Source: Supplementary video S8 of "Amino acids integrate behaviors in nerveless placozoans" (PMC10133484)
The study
The authors film Trichoplax adhaerens, a small, flat, irregularly shaped marine animal with three cell layers and no recognised neurons or muscles. It glides on ventral cilia. They record locomotion and feeding by time-lapse, with and without food, and test what glutamate, aspartate, glycine, GABA and ATP do to these behaviours.

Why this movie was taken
It belongs to the glutamate tests, done on clean glass without algal food, and shows a high dose, 3 mM L-glutamate added to the seawater. The animals are a clonal culture (Grell's strain H1). The view is a single panel in transmitted light, with no fluorescent marker or stain mentioned. Stated magnification is 80X and playback 300X real time. No clock or scale bar is visible in the two frames seen. Whether the start precedes the addition is not stated. The small particles and filaments in the field are not identified.

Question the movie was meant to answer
Does 3 mM L-glutamate change the animal's body shape, area or movement, and if so how and for how long?

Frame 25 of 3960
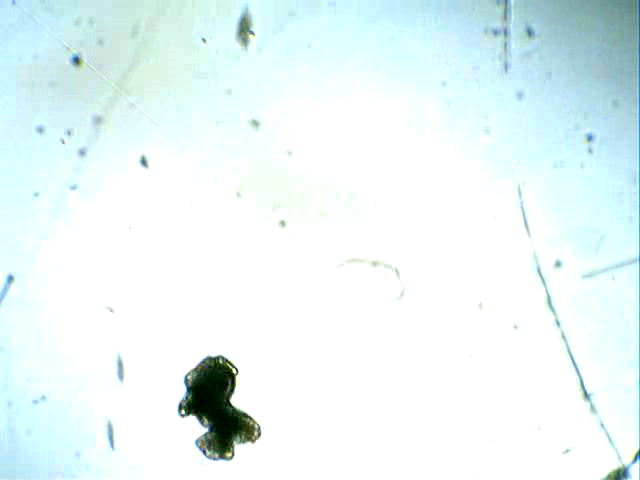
Trichoplax has an upper epithelium of thin ciliated cells, a lower epithelium whose ciliated cells carry it over the glass among lipophil and gland cells that serve digestion, and between them a layer of branched fiber cells. From other work, the upper epithelial cells can contract quickly; fiber cells were long thought to change body shape too, but that remains unproven (PMC8639732). Without recognised neurons or muscles, secreted peptides and small transmitters probably coordinate cilia and contraction. At 3 mM, L-glutamate could act as a signal, perhaps resembling a cue from food, although so high a dose might also act less specifically.

Here the animal is compact and crumpled from the start, not spread as a flat gliding plate. Within about four minutes a notched disc bends open into two lobes and then twists into a larger lobe and two smaller ones joined by a narrow waist, while the glass it covers changes little. Most of the body is nearly opaque in transmitted light, as expected if the tissue is folded or thickened, while the lobe rims are thinner and pass more light. This suggests a contracted, folded state, probably with some edges lifted off the glass. Because the waist forms by bending within minutes, folding explains it at least as well as early fission. Whether glutamate is already acting, or handling caused the contraction, these frames cannot tell.

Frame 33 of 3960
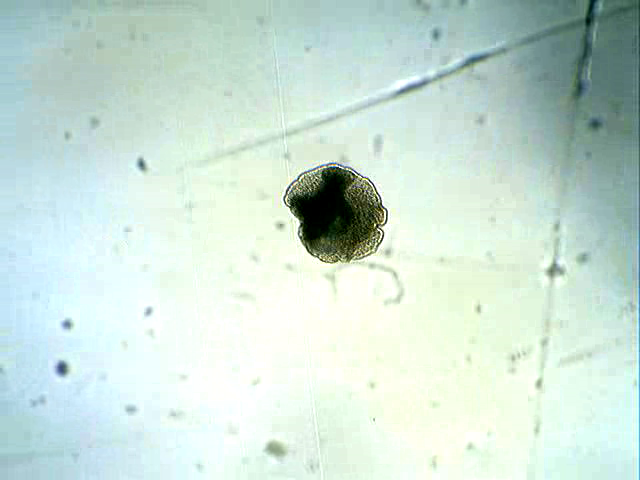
The animal is unfolding and settling onto the glass. Between frames 26 and 33, its protruding folded lobe merges into a nearly round disc, and the thin, granular rim widens around most of the body while the opaque core retreats to a notched patch near one edge. Probably the upper epithelium and fiber cells are relaxing, while the lower epithelium's cilia regain contact and draw the margin outward. The outline grows only modestly, so much of the change is likely folded tissue opening into a thinner plate. At 25 to 30 frames per second of playback, this takes just over a minute.

The jump into frame 26 is not gliding: the scratches on the glass change too, so the dish was moved or the recording cut. If this is the same animal, its crumpling looks more like handling than early fission. Whether glutamate is present yet remains unclear, so the spreading may simply be recovery.

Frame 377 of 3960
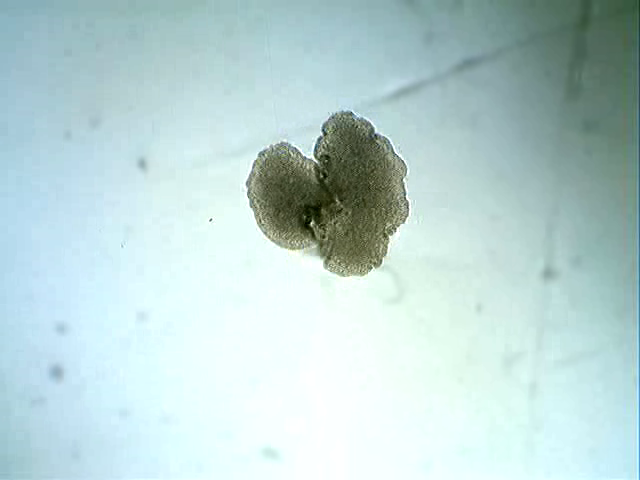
Trichoplax is flattening its folded tissue into thin plates, but a constriction still ties its lobes together. Over roughly an hour, the opaque core shifts to one edge, splits and opens as a second lobe emerges. Projected area rises to a little over twice its starting value, too fast for growth, so unfolding and relaxation probably account for most of it. Nearly all of this gain comes in the first half hour; after that area is almost level and the lobes mainly rearrange. Focus and lighting changed early, but the core stayed dark beside the already thinned plate, so its later clearing is real.

The lobes also change orientation around their junction, apparently turning together, while the animal hardly leaves its spot. Lower-epithelial cilia are therefore probably working, but with the lobes pulling in different directions they generate turning rather than travel. The larger lobe's margin becomes more scalloped, perhaps from local contraction at its edge.

The waist persists through these changes, so it could be a tethered fold or slow fission; the frames do not yet decide. Glutamate's role is still undetermined.

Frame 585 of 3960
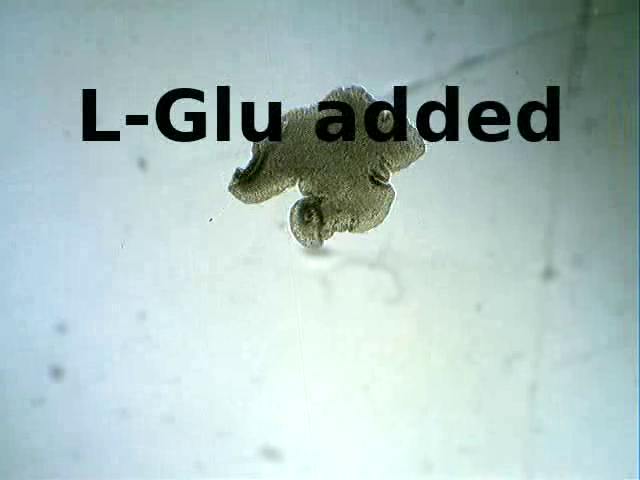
Trichoplax unfolds into one broad, irregular plate, and the caption "L-Glu added", first seen here, makes the earlier contraction and unfolding most likely baseline, not a response to glutamate. Over roughly 35 minutes, the smaller lobe swings around the junction and tissue overlaps there into a dense, nearly opaque fold. By frame 550 the fold opens and much of the body is a continuous thin sheet. The waist therefore looks more like a tethered fold than fission, although a small lobe remains pinched.

Cilia pulling on separate parts of the sheet, with local contraction, could explain this turning and opening with little net travel. Before the fold opens, the light dims and focus sharpens abruptly, and a cluster of grains first shows beside the fold across that step. Their arrival is therefore not seen: they may be shed cells, debris uncovered from beneath the animal, or material brought in or made visible by the disturbance. Tissue later covers part of the spot and uncovers it again.

Now one arm has a dark, probably rolled edge, and the small lobe is curled. Similar folding preceded the caption, so glutamate's effect cannot be judged yet.

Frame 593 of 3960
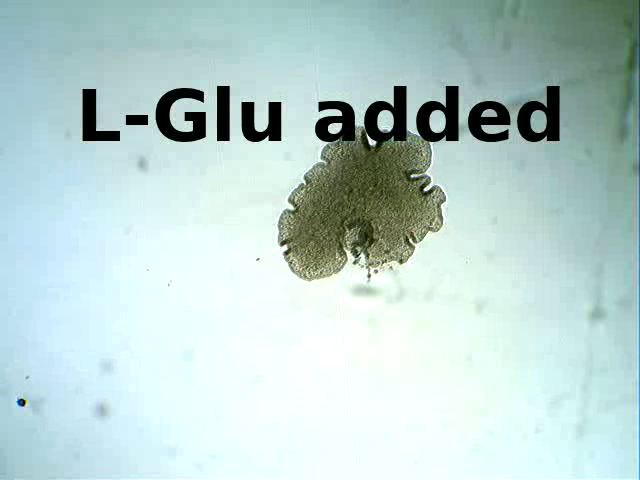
Trichoplax is now a broad, nearly continuous plate, but its margin is cut by several dark, narrow notches. The marks on the glass shift abruptly just after the previous frame, so the dish was moved during a break in the recording, probably for the glutamate addition. The loss of the rolled arm falls in that break. It may reflect early glutamate action, disturbance, or unfolding already under way, and its duration cannot be read from playback.

In the continuous minute or so that follows, the animal holds this shape and creeps only slightly relative to the glass. The notches persist, consistent with local contraction puckering the rim while the lower epithelium keeps the interior flat, so no whole-body contraction has occurred here. Near the curled lobe, tissue draws back from a cluster of grains that stays almost fixed, leaving more of them exposed. They may be shed cells or trapped debris, and do not yet show toxicity.

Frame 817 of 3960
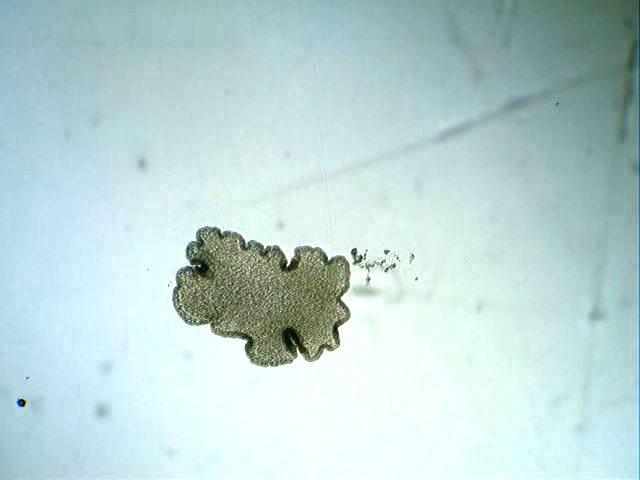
Trichoplax finally pulls its body together and travels, rather than only turning on the spot. The curled lobe shrinks into a dark rim and then merges with the margin, so it was a fold and not a fission product. The body stretches into a band, with one end advancing while the other still sits over the grains, then the rear is drawn in and the animal is a compact, notched disc clear of them. Most of the displacement falls in those few minutes; it then nearly pauses before creeping on and spreading irregularly again. Fixed marks on the glass confirm real travel, a little under one body width in roughly 40 minutes.

Ciliary traction probably pulls the leading edge while fiber cells or epithelial contraction gather the rear. Area changes only modestly, so 3 mM glutamate causes no sustained collapse here, though the margin stays deeply puckered. The grains stay on the glass and no new trail appears, arguing against ongoing cell shedding. Greater travel than at baseline could reflect glutamate, but also recovery from folding.

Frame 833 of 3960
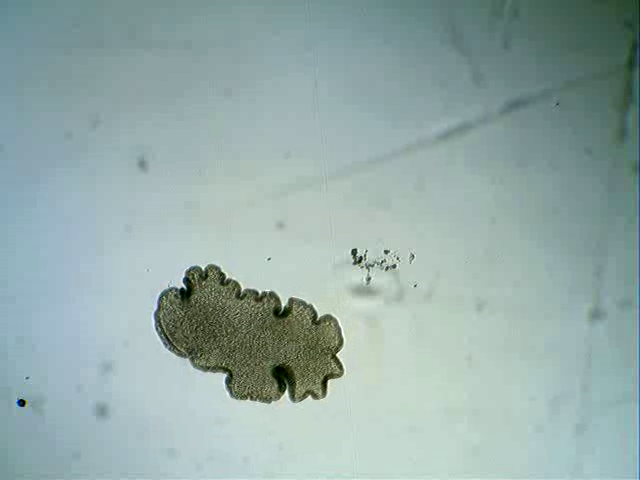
Trichoplax is now gliding steadily as a whole, without having to stretch and gather its rear. In roughly three minutes it moves about a fifth of its body length away from the grains, while the glass marks stay fixed. The major scallops and notches travel with the body, so cilia of the lower epithelium are probably pulling in a fairly common direction across the plate. This is faster than its average since the glutamate break, but close to the earlier burst, so it does not by itself show stimulation.

Within this glide, the lobe at one end spreads outward and its margin smooths, slightly lengthening the animal, while the deep notches persist. Local relaxation and contraction are probably acting side by side. A pale arc inside that lobe's rim suggests a raised or thickened edge. The body's darkening follows the dimmer lighting and is not evidence of thickening.

One speck is uncovered behind the animal and stays put; it could be debris or a shed cell, but there is no wider trail to suggest tissue damage.

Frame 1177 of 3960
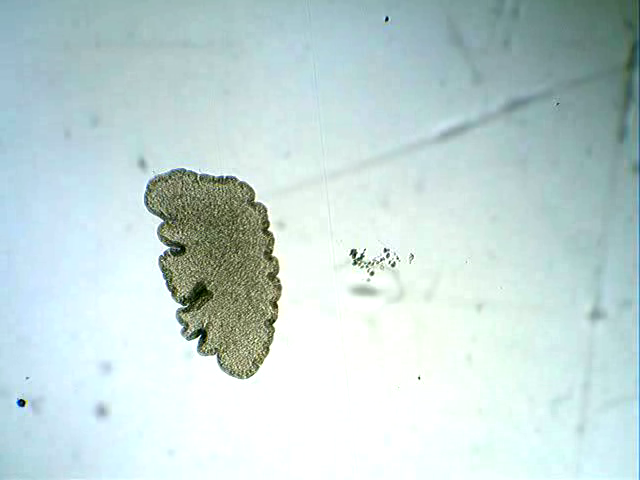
Trichoplax keeps gliding but does not hold its heading, and it stops twice. Over about an hour it moves away from the grains and nearly stalls for about 10 minutes with its outline almost frozen. It then swings briefly, stretches into a band, and nearly stalls again for roughly another 10 minutes. Only then does it reverse and turn, covering more than half a body length in the next 9 to 12 minutes, its fastest stretch here. It finally slows and veers away from the grains again. The glass marks stay fixed, so this is real travel, though the looping path leaves it only about a third of a body length from its start. Placozoans lack a fixed front end, so the lower epithelium's cilia have probably shifted their common direction of pull.

During the reversal the plate bends: deep folds gather along the concave side while notches on the opposite edge open into shallow scallops. Uneven contraction by epithelial or fiber cells could cause this, or the folds could be buckling as cilia pull unevenly. Covered area ends about a sixth larger than it began, so 3 mM glutamate has neither stopped ciliary locomotion nor caused sustained whole-body contraction. Animals usually expand as a feeding pause begins (PMC4558020); in the first stall the plate stays at its smallest area here, so that stall does not look feeding-like. Stimulation remains possible, but undirected wandering would look similar.

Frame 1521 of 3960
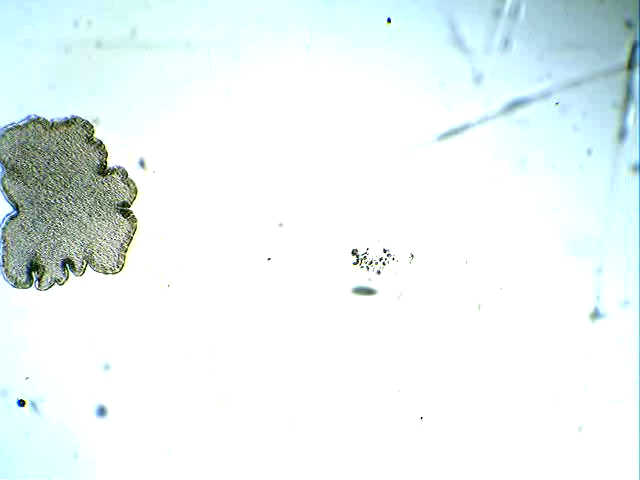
Trichoplax alternates bursts of gliding with near-pauses, still repeatedly changing heading. Over about an hour it retraces part of its path, gathers into a compact, deeply notched plate, then veers away from the grains and stretches into a band. It nearly stops for about 8 to 10 minutes, then covers roughly 0.6 of a body length in the next 10, about as fast as its earlier best burst. Speed is therefore not rising steadily. Lower-epithelial cilia probably align for each run and lose agreement between runs.

The gathering costs about a sixth of the covered area, and the stretch that follows regains it and more, a rise of about a third, just before the stop. So the body truly spreads as well as looking paler under brighter light. Placozoans often expand as a feeding pause begins (PMC4558020), so a weak feeding-like pause is possible, though the simple stretch of a running animal could explain it too.

In the final run the narrow band becomes a broad plate. Opposing notches appear midway, then partly reopen without pinching the body through, so they look like reversible local contraction or buckling, not fission. Only isolated specks are uncovered, with no trail of shed tissue. Glutamate at 3 mM leaves gliding and reshaping intact, but whether it stimulates them remains unproven.

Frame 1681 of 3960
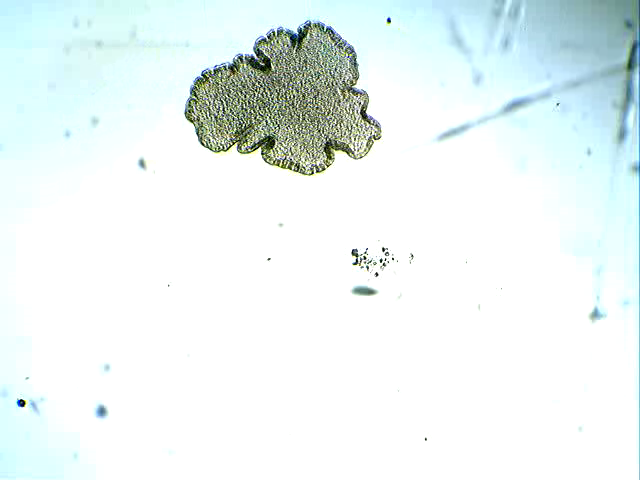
Trichoplax reverses and returns from the field edge in two runs, separated by a stall in which its ends apparently pull against each other. In the first roughly 10 minutes it covers about two-thirds of a body length. For the next 10 the leading margin holds its place while the rear lobe creeps backward and the plate lengthens into a band. Cilia at the two ends are probably driving opposite ways, so traction stretches the body instead of moving it. The band then advances sideways as well as forward, and the rear is drawn in faster than the front advances, leaving a shorter, lobed plate.

Covered area rises by about a fifth from the turn at the edge to the stall, then falls back by frame 1681. Placozoans typically expand as a feeding pause begins and constrict as it ends (PMC4558020), so without food this could be a weak feeding-like pause, a response glutamate might evoke. The opposed pull of the ends would also spread the plate, and one such pause proves neither.

The deep notch beside the rear lobe opens when the band moves off and folds again as the body shortens, consistent with reversible buckling or local contraction. With the whole outline visible again, there is no sustained collapse. Its route passes beside the grains rather than to them, and its speed resembles earlier bursts.

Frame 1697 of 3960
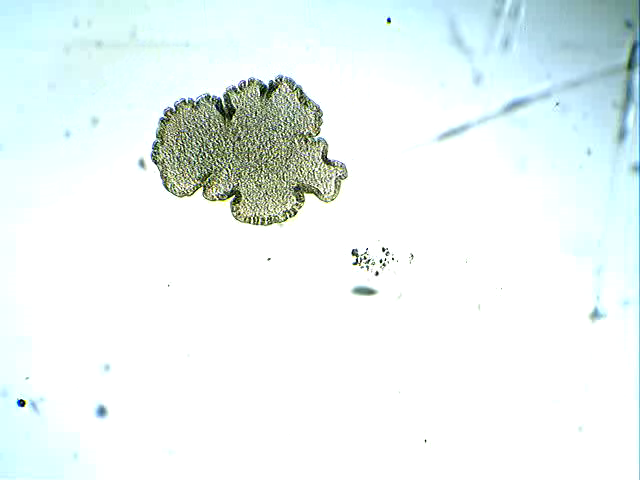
Trichoplax is gliding again as one coherent plate, now with almost no stretching between its ends. In about two minutes it covers more than a third of a body length, first heading inward from the field edge and then veering sideways, so it passes beside the grains rather than making for them. The lobes and notches travel almost rigidly, and the body swings little as the heading changes. Lower-epithelial cilia probably redirected their traction across the plate together, rather than turning the whole body.

Averaged over three minutes, this beats the steady glide around frame 833 by about half, but as one short burst it does not show stimulation by glutamate. Body and glass then look unchanged for the last minute; this may be a stall or repeated video images.

Area hardly changes. The side lobe spreads against its neighbour, narrowing the rear notch into a dark cleft, and fine pleats persist along the rim, consistent with local contraction or buckling.

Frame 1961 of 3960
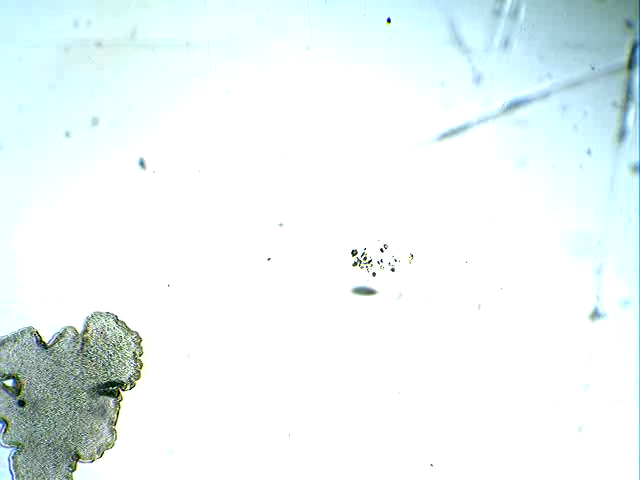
Trichoplax alternates gliding with turning and reshaping along the field edge over about 45 minutes. It first covers about a body length in roughly 15 to 17 minutes and slips partly out of view. It then swings its long axis and returns as a long, nearly fully visible band that almost stops for several minutes, before sliding out again and moving along the edge. Lower-epithelial cilia probably change their common direction of pull, while uneven traction or contraction bends the plate.

During that near-stop the band covers about a fifth more glass than the plate did at the start, so the animal is more spread, not collapsed; the later loss of visible area is mostly cropping. Expansion with a pause resembles the start of a feeding pause in other work (PMC4558020), but stretching by cilia pulling apart would look alike. Scallops and folds rearrange rather than accumulate. The clear gap now inside the body could be a fold closing around bare glass or a true hole; earlier infolding nearby favours the former. A mark belonging to the dish shows through the tissue, consistent with a thin plate.

The animal moves away from the grains and leaves no shed trail. Without a matched control, this wandering does not prove that glutamate stimulates movement.

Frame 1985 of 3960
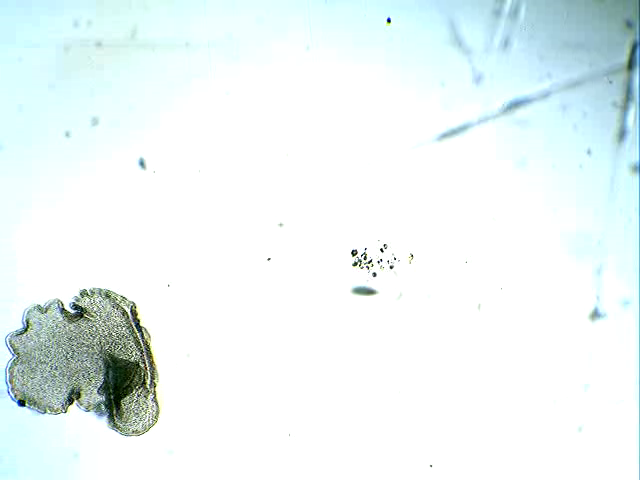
Trichoplax glides fully back into view while twisting, and its outer lobe folds against the rest of the body. In about four to five minutes the main plate turns by very roughly 50 to 60 degrees, but the lobe swings farther, toward its neighbour across the cleft. The cleft narrows into a dark wedge, as expected where thin sheets overlap, and a pale line followed by a dark strip along the lobe's outer side suggests its margin is lifting or rolling. Lower-epithelial cilia probably pull unevenly, shearing and buckling the plate; local contraction by upper epithelium or fiber cells could add to this.

The enclosed gap reaches the margin and opens as a notch, so it was bare glass trapped by infolding, not a hole. The more compact outline and local darkening therefore probably reflect overlap more than whole-body contraction, since most of the plate stays thin. Baseline folding looked similar, so this is not clear evidence of a glutamate effect.

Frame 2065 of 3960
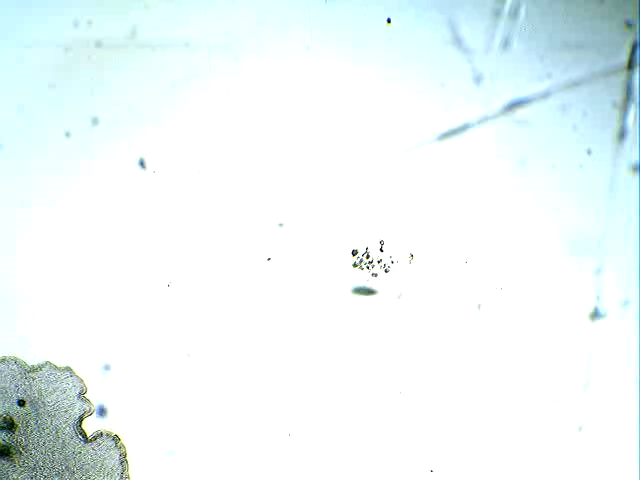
Trichoplax unrolls its outer margin, then pivots and slides back across the field edge. In about 13 to 16 minutes much of the body leaves view. The rolled strip flattens within the first two or three minutes, so its lifting was brief. The overlap between the lobes stays dark longer, then passes out of clear view as two smaller dark folds remain near the edge, so only partial unfolding is certain. Meanwhile successive margin notches sweep the same way around the body, indicating rotation by several tens of degrees. Lower-epithelial cilia probably pull in unequal directions around the plate, combining torque with travel.

Fine pleats ride along with the turning rim and one deep notch widens, consistent with local contraction or buckling. Stationary marks show through the tissue, and two blurred ones are re-exposed as it withdraws, so they are not newly shed cells. The visible plate remains thin, but cropping prevents any area measurement. Turning also occurred at baseline, so glutamate stimulation remains unproven.

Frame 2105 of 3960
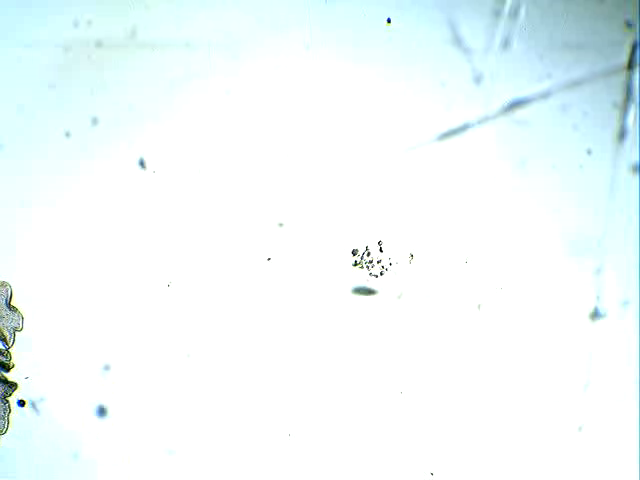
Trichoplax reverses its swing and leaves the field almost entirely. In roughly 7 to 8 minutes the plate first slides down past the field corner, with its notches sweeping one way around the rim and its outer margin uncovering the dark speck. About two to three minutes in, the same notches sweep back, tissue covers the speck again, and the body then withdraws sideways. Lower-epithelial cilia probably reversed the torque across the plate before agreeing on an exit direction.

During the withdrawal the deep notch closes into a stack of dark pleats, while the lobes on either side stay thin. This is consistent with the rim bending inward and buckling where neighbouring lobes pull or turn unequally, though local contraction could add to it.

The speck stays fixed throughout, so it lies on the glass. A faint streak beside it is newly exposed and could be debris or something the animal left. With only a sliver visible, neither area nor any glutamate effect on shape can be judged.

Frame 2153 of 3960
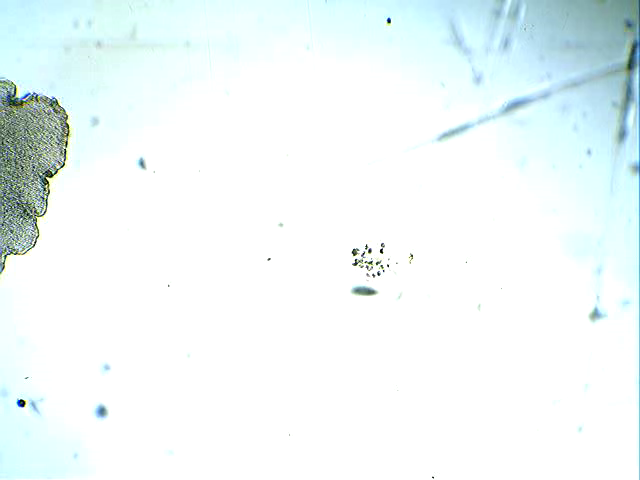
Trichoplax leaves the field, then reverses and glides back in while unfolding its leading margin. Over about 8 to 10 minutes the last sliver withdraws in the first two to three, the animal is out of view for several minutes, and it re-enters farther along the same edge. The glass marks stay fixed, so this is real travel. It is probably the same animal, since a crawl of that distance fits its earlier speeds.

The margin first re-enters crumpled, with dark pleats between its lobes. Within about a minute and a half most pleats flatten into an evenly thin sheet, and the deep indentations become shallower notches as the front advances. Cilia of the lower epithelium probably pull the edge outward while contracted or buckled tissue relaxes, much as in the baseline unfolding.

No new shed tissue appears on the vacated glass. So hours after the caption gliding and unfolding persist in 3 mM glutamate, but cropping prevents area measurement, and one reversal does not show stimulation.

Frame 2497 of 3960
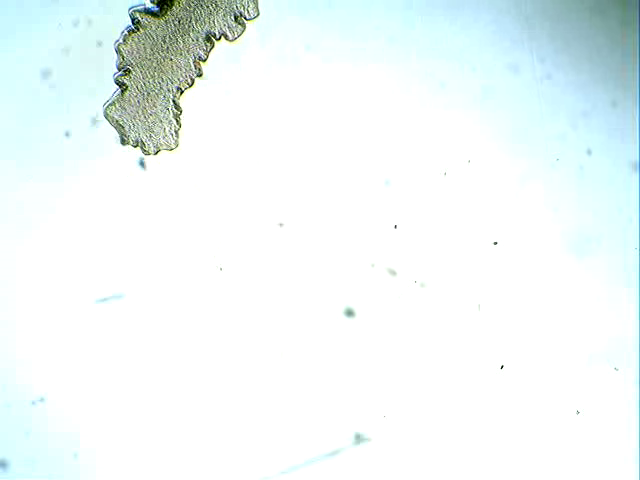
Trichoplax runs, folds and opens repeatedly, then makes its fastest run so far. It glides fully into view, trailing dark folds, and turns back toward the edge. The marks on the glass then change three times, so the dish was repositioned or the recording interrupted; displacement across those breaks is not locomotion, and identity is probable, not certain. Between breaks it does travel: twice it covers most of a body length in about seven minutes and partly leaves view.

A dark fold already present at one end becomes a flap doubled over the plate. In about five minutes after the last break the covered area drops to little more than half that of the spread plate, then recovers fully as the flap opens and the body stretches into a very long band. That band travels about a body length in roughly five minutes, about twice the pace of its earlier bursts. Lower-epithelial cilia probably pull in a common direction for this run, after unequal traction or local contraction had buckled the sheet.

Fine scallops now ring nearly the whole margin, but the band covers as much glass as hours before, so they are not a sign of lasting shrinkage. Rim contraction could be a late glutamate effect, but handling could also cause it. One fast run does not prove stimulation. Some marks persist across dish moves, so those lie in the optics.

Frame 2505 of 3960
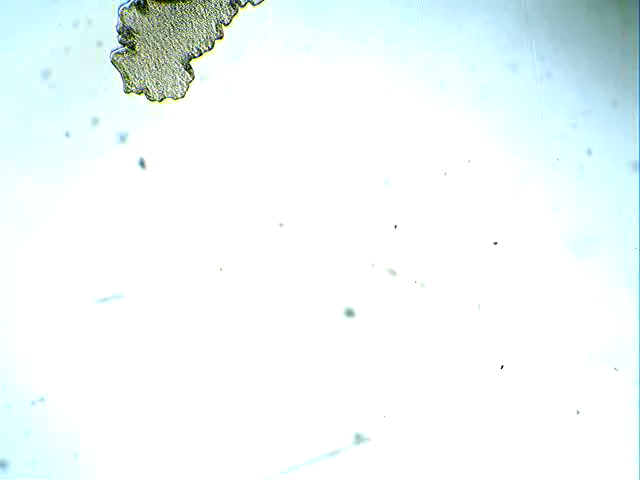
Trichoplax carries on the same run, drawing its rear out of the field at a steady, fast pace. In roughly a minute and a half the trailing lobe pulls away from the fixed marks on the glass by about two-thirds of its own width or a little more, so this is real travel and not a dish move. The left corner, end and waist of that lobe advance by similar amounts with only slight rotation, which suggests that lower-epithelial cilia are still pulling in a common direction and the rear is not being drawn in by a strong contraction.

Shape changes are local: the trailing lobe broadens slightly and bulges beyond the waist on one side, turning a shallow pleated indentation into a sharper notch. Probably the rim there buckles as the tissue ahead pulls, though local contraction could contribute. Elsewhere the scallops travel with the body.

One blurred mark is uncovered near the rear; its soft focus matches other background marks, so it is weak evidence of shedding. With the front out of view, whole-body area and any glutamate effect cannot be judged.

